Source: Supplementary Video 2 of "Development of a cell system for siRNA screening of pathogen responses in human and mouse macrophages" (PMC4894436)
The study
The authors build human and mouse macrophage reporter cell lines that give readouts of NF-κB and/or TNF-α promoter activity, test them with Toll-like receptor ligands and bacteria, and work out siRNA delivery for screening.

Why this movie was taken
It is part of the basic description of the mouse reporter line RAW G9, a clone of RAW264.7 macrophages. The cells carry GFP-RelA (p65) and, from the mouse tnf promoter, mCherry fused to a destabilising PEST sequence (half-life about 1 h), so that red intensity follows promoter activity. This movie shows the red mCherry channel only, as a single panel; the GFP channel of the same field is in another movie. Live cells were given 10 ng/ml LPS after the first image. Images were taken every 8 min over a field of 107 x 107 µm; playback is stated as 8 frames/s. No clock or scale bar is visible in the frames seen.

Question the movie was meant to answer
Does tnf promoter-driven mCherry signal change over time after LPS, and if so when and in which cells?

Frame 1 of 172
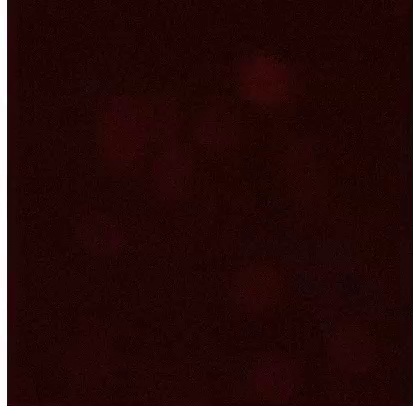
These are RAW G9 mouse macrophages, built to report how they respond to bacterial lipopolysaccharide. In macrophages generally, LPS is passed through CD14 to TLR4–MD-2, whose adaptors MyD88 and TRIF activate IKK and MAP kinases; IκB is degraded, RelA enters the nucleus, and the *tnf* promoter, already accessible in this lineage, fires within minutes. Here that promoter also drives mCherry-PEST. Because the protein must be transcribed, translated and folded into a mature fluorophore, its signal should lag promoter firing, while its roughly 1 h half-life should let it fall once synthesis slows. The experiment asks when each cell switches on, how strongly, and for how long.

This image precedes LPS, so it records the resting state. The promoter appears nearly silent: almost all of the eleven or so cells show only a very weak, diffuse haze. One cell is clearly brighter than its neighbours, at roughly twice their level, so basal signal already differs within a clonal line. That could reflect sporadic promoter firing, differences in reporter expression or cell thickness, or some autofluorescence; a single image cannot separate these. RelA is not visible in this channel, but the GFP-RelA movie of the same field shows it as a bright rim around dark nuclei, so NF-κB is indeed resting in the cytoplasm.

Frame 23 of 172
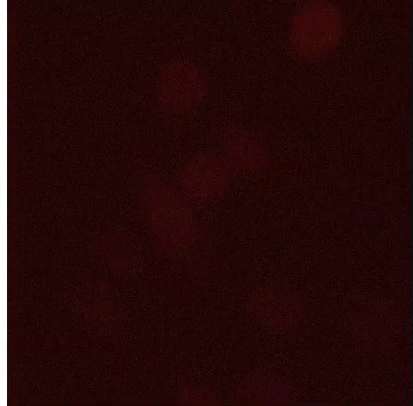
About 3 h into LPS, the macrophages still show little *tnf*-driven mCherry. Most remain close to background, and only a few loosely clustered cells near the brightest one look slightly stronger at the end of the interval. That gain is small and late, so cell rounding or focus could explain it as well as early induction. The GFP-RelA movie of the same field shows RelA filling the nuclei by about 0.6 h and still concentrated there in most cells of the cluster for the rest of this interval, so the promoter has probably already fired. In RAW 264.7 cells given the same LPS dose, TNF mRNA is raised by 1 h but greatest only at 6 h (PMC6234144). A slowly building message, mCherry maturation and PEST-driven degradation may together be holding back visible protein.

The brightest cell keeps its lead throughout. With a roughly 1 h half-life, mCherry from a single burst before LPS should have fallen to about one eighth, so sustained synthesis, or a contribution from autofluorescence, now fits better than one sporadic firing.

The cells are also motile: the brightest travels roughly 20 µm away from the cluster, whose members rearrange, while cells elsewhere move in other directions, which argues against simple stage drift.

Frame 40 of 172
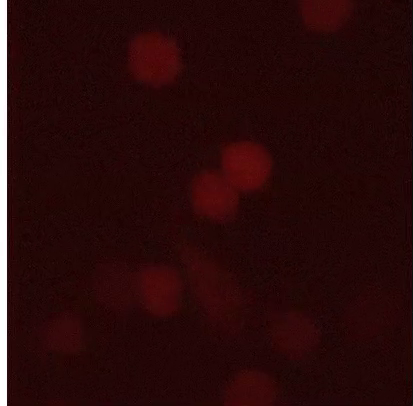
Between about 3 and 5.2 h after LPS, most of the macrophages are clearly accumulating *tnf*-driven mCherry, so the faint gain noted earlier now reads as the start of induction. The rise is gradual and uneven. Two cells that come into contact, and a separate cell nearby, brighten most and overtake the cell that led at rest, which gains only modestly. An elongated neighbour and a few others stay dim. Some cells round up, which would concentrate signal, but a cell that was already round brightens too, so shape alone does not explain it.

With a roughly 1 h protein half-life, a continuing rise means that production of mature mCherry still exceeds degradation. This weakens the idea of one early pulse merely delayed by maturation. Either the promoter remains active or, possibly, reporter mRNA persists. Cell differences probably reflect TLR4 signalling, promoter bursting or translation.

The cells keep migrating; one travels nearly 30 µm while brightening, so induction does not require them to stop.

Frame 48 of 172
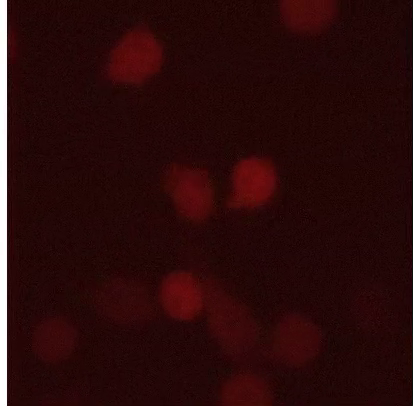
Between about 5.2 and 6.3 h after LPS, the macrophages are still adding *tnf*-driven mCherry, but unevenly. The interval is roughly one reporter half-life, so without new mature protein each cell should have lost about half its signal; instead none clearly dims. Transcription is therefore probably continuing, although translation of lasting mRNA or late fluorophore maturation could contribute.

The two cells that had been touching pull apart and their outputs diverge: one brightens further, while its partner, which pushes out short protrusions, changes little. Contact is thus not needed to sustain the signal, and the difference probably lies in each cell's own TLR4 signalling, promoter activity or translation.

A rounded cell beside the dim elongated one also brightens strongly. It becomes more compact, so part of its gain may be concentration. Weaker cells nearby rise slightly without shrinking, however, which supports real accumulation. The elongated cell stays dim, so the slow responders still lag rather than catch up.

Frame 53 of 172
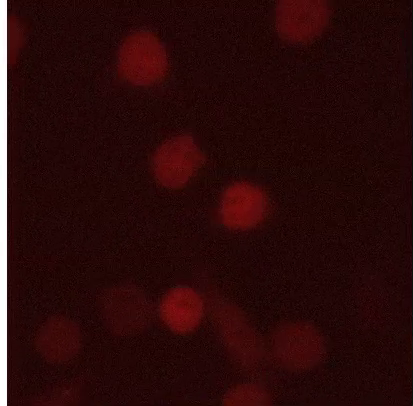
The responding macrophages are still accumulating *tnf*-driven mCherry, though most now do so more slowly. Over these 40 min (about 6.3 to 6.9 h), a reporter with a roughly 1 h half-life would lose over a third of its signal if no new mature protein appeared; instead the compact cell gains about a quarter and the other bright cells roughly 5–15%. New mCherry is therefore still outpacing degradation, probably through continued transcription or lasting mRNA. The slower rise in most cells could mean that output is approaching a balance with degradation, but it has not reached one yet.

The separated pair meets again briefly and then moves apart, each cell ending about 7–9 µm from its start. The brighter cell keeps its lead, so this contact neither evens out nor visibly boosts their signals. Its partner gains slightly but also rounds up, so concentration may explain that. The elongated cell and its dim neighbours remain weak, so the differences between cells persist.

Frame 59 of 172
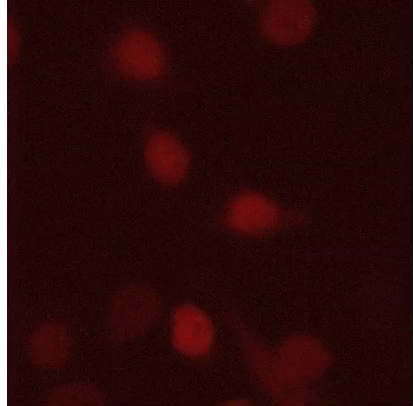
Most macrophages now hold *tnf*-driven mCherry nearly level while their shapes and positions change, and the compact cell still edges upward. Over these 48 min (about 6.9 to 7.7 h), a roughly 1 h half-life would remove over 40% of the signal without new mature protein, yet the bright cells stay bright. Production is therefore matching or slightly exceeding PEST-driven loss, although continued transcription and lasting mRNA remain indistinguishable. The brighter cell of the former pair looks slightly weaker at the end, but it has also elongated and put out thin processes, and its GFP-RelA in the companion movie weakens with it, so thinning or focus probably explains that.

The dim elongated cell advances roughly 10 µm with a broad front and a tapering tail, as a polarised migrating macrophage would, and by mid-interval it meets its rounded neighbour. Actin-driven protrusion at the front and myosin contraction at the rear probably move it. Neither cell brightens clearly after contact, so motility does not require strong *tnf* reporter output, and touching does not rapidly raise it.

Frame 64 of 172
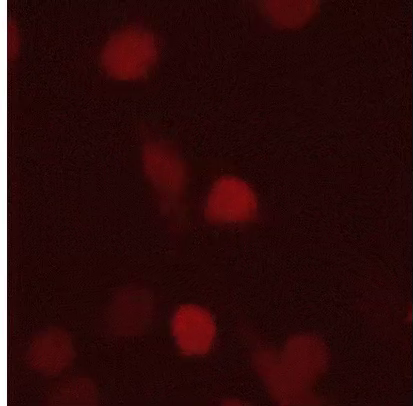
The macrophages keep remodelling their shapes while *tnf*-driven mCherry stays level or creeps upward. Over these 40 min (about 7.7 to 8.4 h), loss without replacement would exceed a third, yet the compact bright cell that barely moves gains a few per cent, so production still at least offsets PEST-driven degradation.

The other bright cell, drawn out earlier, extends a broad process toward a neighbour. Its body then advances about 6–7 µm in that direction, and the process disappears as the cell rounds up. Actin-driven extension followed by myosin contraction would probably produce this sequence. The cell looks brighter once compact, which supports the earlier suggestion that thinning, rather than falling output, made it look weaker.

The neighbour does the reverse, dimming as it elongates and sends out a faint process. Spreading or a change of focus could account for this, so it is not yet evidence of shutdown. The dim polarised cell and its rounded neighbour remain in contact without clearly brightening, so the slow responders still lag.

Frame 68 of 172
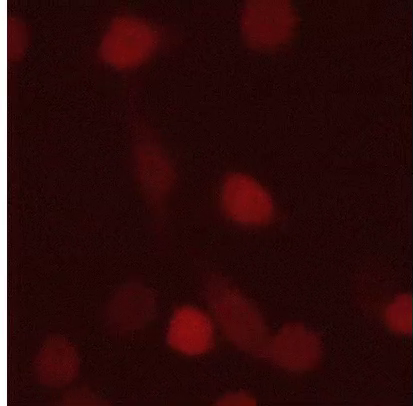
The dim polarised macrophage crawls roughly 20 µm past its rounded neighbour in 32 min (about 8.4 to 8.9 h) and comes to lie beside the compact bright cell. Its front extends first as a faint process and its body follows, fastest midway, while a tapering rear still reaches the neighbour it is leaving. Actin-driven protrusion, then rear contraction, would probably produce this order. Its *tnf*-driven mCherry stays low, so the migration machinery runs without strong reporter output.

The compact bright cell gains about 10% when unreplaced reporter would have fallen by about 30%, so production again exceeds degradation there. The stretched cell farther off lengthens at both ends and dims further. Spreading could still explain this, but a fall in synthesis is becoming plausible; if it rounds up without recovering its signal, that would favour real decline. A bright cell entering at the field's edge has migrated in, so it is not a new responder.

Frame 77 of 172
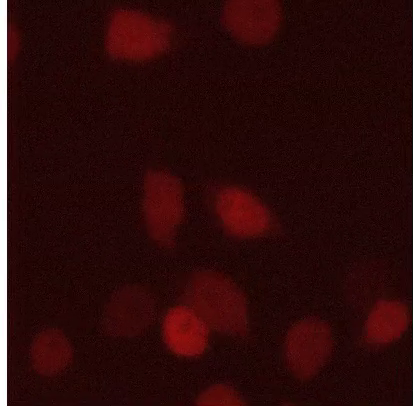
The stretched macrophage regains its *tnf*-driven mCherry signal as it contracts, which is the test set earlier. Between about 8.9 and 10.1 h its trailing process withdraws, its body advances roughly 10 µm, and it becomes shorter, broader and clearly brighter. Its earlier dimming was therefore probably mostly thinning or focus, and the suggestion of falling synthesis is weakened, although some new mCherry could add to the recovery.

Without replacement, about 55% of reporter would have been lost over these 72 min, yet the bright cells stay bright and the compact one is still slightly stronger than at the start, so production balances degradation or exceeds it a little.

The dim migrating cell frees its tail from the neighbour it was leaving, then stops travelling far and broadens against the compact bright cell. About an hour of close apposition does little to its signal, which fits cell-intrinsic limits on output. Late on, the bright cell shows a small mCherry-poor spot. It lies inside the area that the GFP-RelA movie shows as the RelA-poor nucleus, so it is probably a nucleolus rather than a vacuole.

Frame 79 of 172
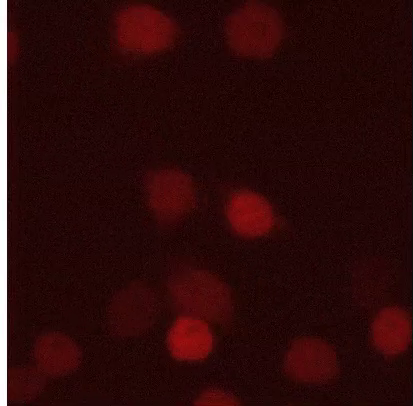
The macrophages are mainly remodelling their shapes, while *tnf*-driven mCherry stays near its plateau. Over these 16 min (about 10.1 to 10.4 h), unreplaced reporter would have fallen by only about 17%, so an unchanged signal is a weak test of continuing synthesis.

The elongated cell with moderate signal draws in its tapered end, shortening from roughly 21 to 15 µm while widening. It does not brighten. Because its outline covers nearly the same area, its reporter is probably not much more concentrated, so rounding up need not raise signal.

The dim cell changes direction. It pulls in the corner on one side and shifts about 5 µm along the compact bright cell, with a faint process leading. Its cytoskeleton has probably repolarised, so its earlier halt was only a pause. The bright cell's mCherry-poor spot persists as the cell rounds up, which favours a real internal structure over noise. A weak cell appearing at the field's edge has crawled in, so it is not a new responder.

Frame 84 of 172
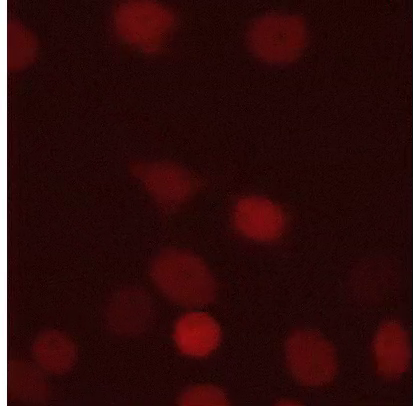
The dim macrophage finishes detaching from the compact bright cell, leaving a clear gap by the end of these 40 min (about 10.4 to 11.1 h). Its body shifts about 6 µm away and rounds into a smoother oval, probably as adhesions on the contact side release and cortical myosin pulls that edge in. Its *tnf*-driven mCherry stays low, so neither prolonged contact nor its loss visibly changes output.

The compact bright cell elongates briefly, then rounds up again with its signal intact. Without replacement over a third of its reporter would have been lost, so production still offsets degradation there. Its mCherry-poor spot shifts between images but stays within the RelA-poor nucleus seen in the GFP movie, which suits a nucleolus carried along as the nucleus moves or turns.

The other bright cell withdraws thin processes from both ends and broadens. It ends slightly dimmer despite being rounder, so rounding does not account for this. Falling synthesis is possible, but spreading or focus could also explain such a small change.

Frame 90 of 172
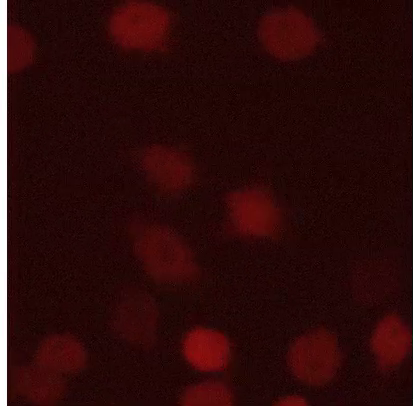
The two brightest macrophages of the central group are diverging in their *tnf*-driven mCherry output. Over these 48 min (about 11.1 to 11.9 h), about 43% of the reporter would be lost without replacement. The compact cell nearly holds its signal, so it must still be making new mCherry. The other bright cell fades progressively, mainly in the second half. Its outline stays similar in size, so spreading alone does not explain the loss. Falling synthesis, suggested earlier, is now more likely, probably from weaker promoter activity or mRNA loss, though its blurring edges mean focus may contribute. Uniform photobleaching fits poorly, because the compact cell barely dims.

The dim cell and its former contact move in opposite directions, widening their centre-to-centre distance by roughly 12 µm. The dim cell lengthens along its path as though repolarised, so its rounding after detachment was brief. Elsewhere, a weak cell crawls in from the field's edge against a neighbour, and neither visibly brightens.

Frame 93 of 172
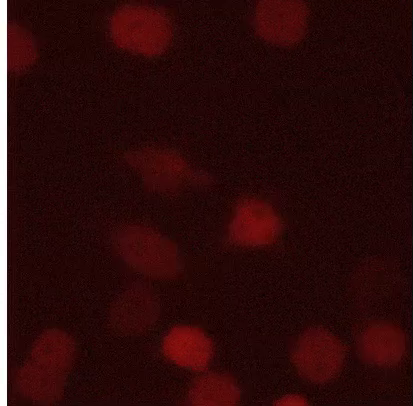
The second bright macrophage of the central group stops fading, so the sustained shutdown suggested in the last note is less secure. Over these 24 min (about 11.9 to 12.3 h), about 24% of its *tnf*-driven mCherry would be lost without replacement, yet its signal holds or rises slightly as its blurred edge sharpens. Focus or cell thickness probably contributed to the earlier fade. It also puts out and withdraws a small protrusion, then shows an mCherry-poor spot within its nucleus, probably a nucleolus.

The compact cell shifts about 5 µm and meets a neighbour by the third image, staying bright although it slips a little below its peak. A bright cell near the field's edge rounds up but dims despite a similar outline area. Its GFP-RelA dims in the same images in the companion movie, so height or focus explains this better than reduced synthesis. A weaker cell extends processes first on one side and then the other, ending spindle-shaped, probably through competing actin-driven fronts rather than one stable polarity.

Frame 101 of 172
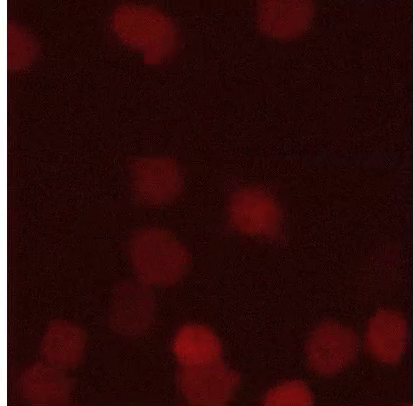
Most macrophages are still replacing *tnf*-driven mCherry as fast as they lose it. Over these 64 min (about 12.3 to 13.3 h), about 52% would go without new mature protein, yet the compact cell stays bright. The second bright cell dims only modestly and unevenly while its edge blurs again. It is therefore still producing reporter, perhaps at a lower rate, and focus or thickness remains an alternative.

The compact cell's neighbour broadens against it, and they stay in contact for roughly 40 min without their signals converging, in keeping with earlier contacts.

The weak cell beside the dimmest one stretches to about 25 µm, first one way and then the other. Its body then follows the second extension, and it rounds to about 15 µm against the dimmest cell. It looks slightly brighter once round, probably through concentration. The spindle-shaped cell also withdraws both processes within about half an hour, so neither of its competing fronts won. These cells probably alternate actin-driven spreading with myosin-driven retraction, without matching changes in reporter output.

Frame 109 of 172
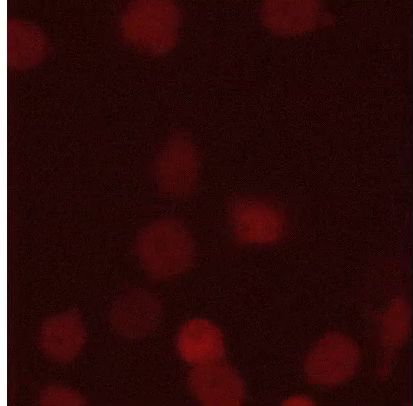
In the brighter macrophages the balance between mCherry production and loss has tipped downward, though production still replaces most of what is degraded. Over these 64 min (about 13.3 to 14.4 h), about 52% of the reporter would disappear without replacement; the compact cell loses only about 8% and the second bright cell slightly less. Both are now well below their levels at 10–11 h, the compact cell by about a quarter and the second by about a third. A rounded, moderately bright cell farther off holds steady, so the fall is not shared by all, which argues against uniform photobleaching. Waning *tnf* promoter output or reporter mRNA probably accounts for it, with some help from focus or thickness.

The compact cell and its neighbour stay in contact throughout, yet their signals still do not converge.

A weak cell near the second bright one narrows, extends a pointed front and moves roughly 7 µm that way, so it has probably repolarised. A brighter cell at the field's edge changes from an oval to a drawn-out shape with a lasting narrow process. It dims as it stretches, which favours thinning over reporter shutdown. The weak and dimmest cells separate slightly, again without a clear change in output.

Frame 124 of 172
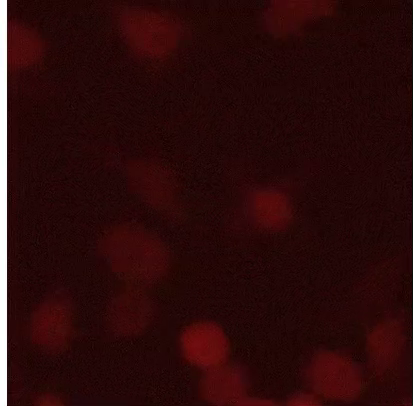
Most macrophages are now losing *tnf*-driven mCherry faster than they replace it. Over these 2 h (about 14.4 to 16.4 h), about 75% would go without new mature protein. The compact cell dims by only about a sixth, so production persists there, probably at a lower rate as promoter activity wanes or reporter mRNA decays. The second bright cell loses about a fifth and its visible body shrinks, but the GFP-RelA movie shows it sending out several thin arms by the end, so spreading may account for part of this. Its mCherry falls relative to its GFP-RelA as well, which favours a real decline. A rounded, moderately bright cell barely changes, so bleaching alone fits poorly.

The edge cell withdraws its process and rounds, stretches again, then partly compacts but stays dim, so thinning alone no longer explains its loss. The weak and dimmest cells touch again for about an hour, without either brightening.

Near another edge, a rounded cell elongates and gives way, within about 16–24 min, to two touching bodies, each about half its size and with its own nucleus in the GFP-RelA movie. It has probably divided, sharing its reporter between daughters, although a second cell crawling in cannot be fully excluded.

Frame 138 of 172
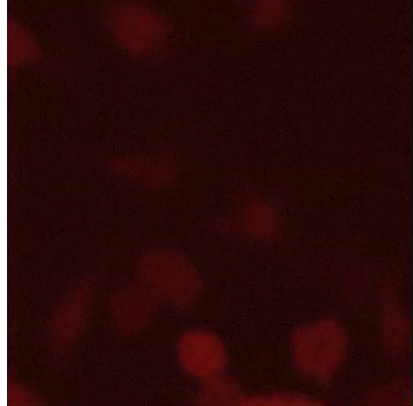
The decline in *tnf*-driven mCherry is uneven from cell to cell. Over these 112 min (about 16.4 to 18.3 h), about 73% of the reporter would go without replacement. The compact cell and a rounded cell far from it nearly hold their signals, so both must still be making mCherry, and uniform photobleaching fits poorly. The second bright cell fades by over a third. In the GFP-RelA movie it is flattened into a star with several thin arms for most of this time, so spreading contributes. But when it briefly rounds it does not regain its earlier brightness, and its mCherry falls relative to its GFP-RelA, which favours falling synthesis from weaker promoter activity or mRNA loss.

A moderately bright oval cell dims as it stretches into a spindle, so thinning could explain its loss. The weak cell separates from the dimmest one, then moves roughly 10 µm and settles against it again; neither brightens. A rounded cell near the field's edge develops a central mCherry-poor spot late on, matched by a dim spot in GFP-RelA, so it is probably a nucleolus coming into focus. Migration and remodelling therefore continue whether output holds or falls.

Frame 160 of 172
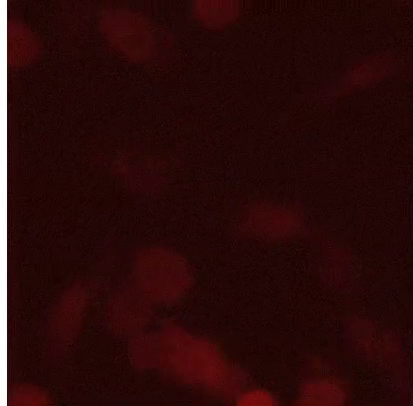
The brightest macrophages still make *tnf*-driven mCherry about 21 h after LPS, while weaker cells continue to fade. Over these 176 min (about 18.3 to 21.2 h), about 87% of the reporter would go without replacement. The compact cell stays bright for roughly the first two hours, so production clearly persists. Its dim neighbour gives way, within about 24 min, to two smaller bodies that move to either side of it, each with its own nucleus in the GFP-RelA movie; the neighbour has probably divided, though a second cell may have crawled in from the edge. Later another moderately bright cell pushes in beneath the compact one, so the long, broad shape at the end is probably several overlapping cells rather than one spread cell. The compact cell's late dimming may come from being flattened or displaced in this crowd. For about 24 min it shows an mCherry-poor spot inside its RelA-poor nucleus, probably a nucleolus.

The faint cell farther from this group nearly merges with background, which favours waning synthesis, though focus or bleaching may contribute. The rounded cell with the central spot briefly touches a weaker neighbour, then moves about 12 µm to the field's edge, which cuts it off.

At another edge, a broad signal resolves into two bodies, one of which becomes a spindle-shaped cell farther inside. GFP-RelA already shows two nuclei before they part, so two overlapping cells separating fits better than division here. The weak and dimmest cells remain together without brightening.

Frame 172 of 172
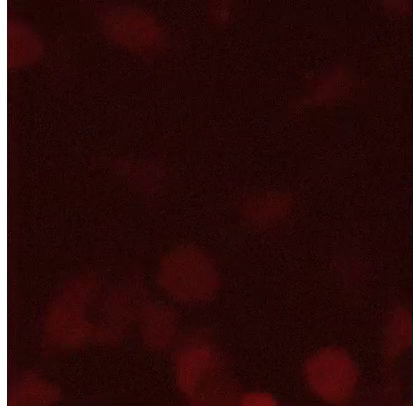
The macrophages end the recording, about 22.8 h after LPS, with a weaker but still active *tnf*-driven mCherry response. Over these 96 min, about 67% of the reporter would go without replacement. The compact bright cell first regains its brightness as it emerges from the crowd around it, which supports overlap or flattening as the cause of its earlier dimming. It then loses about a third over the last hour, faster than its GFP-RelA weakens, so falling synthesis now becomes likely there too, though focus may contribute. A round cell above it shifts only a few micrometres and keeps its moderate signal, and the rounded cell at the edge crawls back inward and stays bright, so production persists in both.

A moderately bright cell leaves the group beside the compact cell, crosses past the round cell and over the dimmest one, and reaches the spindle-shaped neighbour, covering roughly 30 µm in about half an hour. The dimmest cell and a small cell beside it stretch the same way. Neither gains much signal, so meeting brighter cells again leaves output unchanged.

Across the movie, visible induction begins around 3 h, output rises to a broad peak at about 8.5–10.5 h in the bright cells and wanes unevenly from about 11–12 h. Prolonged production probably reflects sustained or recurrent promoter firing, possibly with lasting mRNA; this channel alone cannot link it to RelA dynamics.

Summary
In macrophages generally, LPS acts through TLR4 to release RelA into the nucleus and drive *tnf* transcription. In RAW G9 cells, mCherry-PEST follows that output with a maturation lag and a roughly 1 h half-life, so its level reflects production against degradation. Before LPS nearly all cells showed only a faint haze, though one was distinctly brighter. A faint gain appeared by about 3 h, and most cells clearly brightened by about 5 h. The rise slowed after about 7 h, and the bright cells reached a broad peak at about 8.5–10.5 h. From about 11–12 h the signal waned unevenly; by 14.4 h three bright cells had lost roughly a quarter to a third of their peak, and by 22.8 h they kept about 20–40% of it. Because a single reporter pulse would have decayed far faster, cells must have kept producing mCherry, probably through sustained or repeated promoter firing, possibly with lasting mRNA. Such slow timing fits RAW 264.7 cells given the same LPS dose, whose TNF mRNA is greatest at 6 h and lower by 10 h (PMC6234144). Meanwhile the cells crawled, stretched, rounded, met one another and in two places probably divided, without matching changes in output; stretching and rounding often altered apparent brightness, probably through thickness or focus.

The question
The movie answers this partly. mCherry clearly changes after LPS: cells are nearly dark at frame 1, still weak at frame 23 (2.9 h), clearly induced by frame 40 (5.2 h), still rising at frame 59 (7.7 h), near peak at frame 79 (10.4 h), clearly lower by frame 109 (14.4 h) and weaker still at frame 172 (22.8 h). Most visible cells respond, but to different degrees and at different times: a compact cell peaks at about 10.5 h and stays brightest for many hours, a moderately bright one holds its level to at least 16 h, and one neighbour remains dim. The resting leader was overtaken by others. In the GFP-RelA movie of the same field, RelA fills the nuclei by about 0.6 h, and in most cells this accumulation has largely gone by about 5 h, so reporter output peaks hours after the first nuclear wave. Without an unstimulated control, the movie alone cannot assign the rise to LPS. Focus, bleaching and migration across the field's edges limit exact timing, and promoter firing itself precedes visible mCherry.

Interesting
First, bright and dim cells kept their differences through prolonged contact. The dimmest central cell has at least as much GFP-RelA as the brightest, while another cell with far less GFP-RelA has more mCherry, so neither cell thickness nor RelA abundance sets the output. It may be limited by TLR4 signalling, chromatin, reporter insertion or translation within each cell. I am fairly confident of the differences, less of the cause. Following GFP-RelA and mCherry in many cells, with single-molecule RNA FISH for *tnf* and the reporter at the end, would test it.

Second, output outlasted one reporter half-life many times over, then fell at different times in different cells. This could mean recurrent promoter firing, lasting mRNA or autocrine TNF feedback. In another macrophage line with a TNF promoter–mCherry reporter and a higher LPS dose, the signal peaked at about 7.5 h (PMC5431130), so a late peak is not peculiar to this clone. Continued production is quite secure; its source is not. Adding actinomycin D or blocking TNF at the plateau, with a bleaching control, would separate these.

Third, mCherry-poor spots appeared and moved or vanished inside several cells. The clearest lay within the nucleus as outlined by GFP-RelA, so they are probably nucleoli passing in and out of focus rather than vacuoles or macropinosomes. My confidence is moderate in these blurred images. A nucleolar label such as tagged fibrillarin, imaged by confocal microscopy, would confirm it.

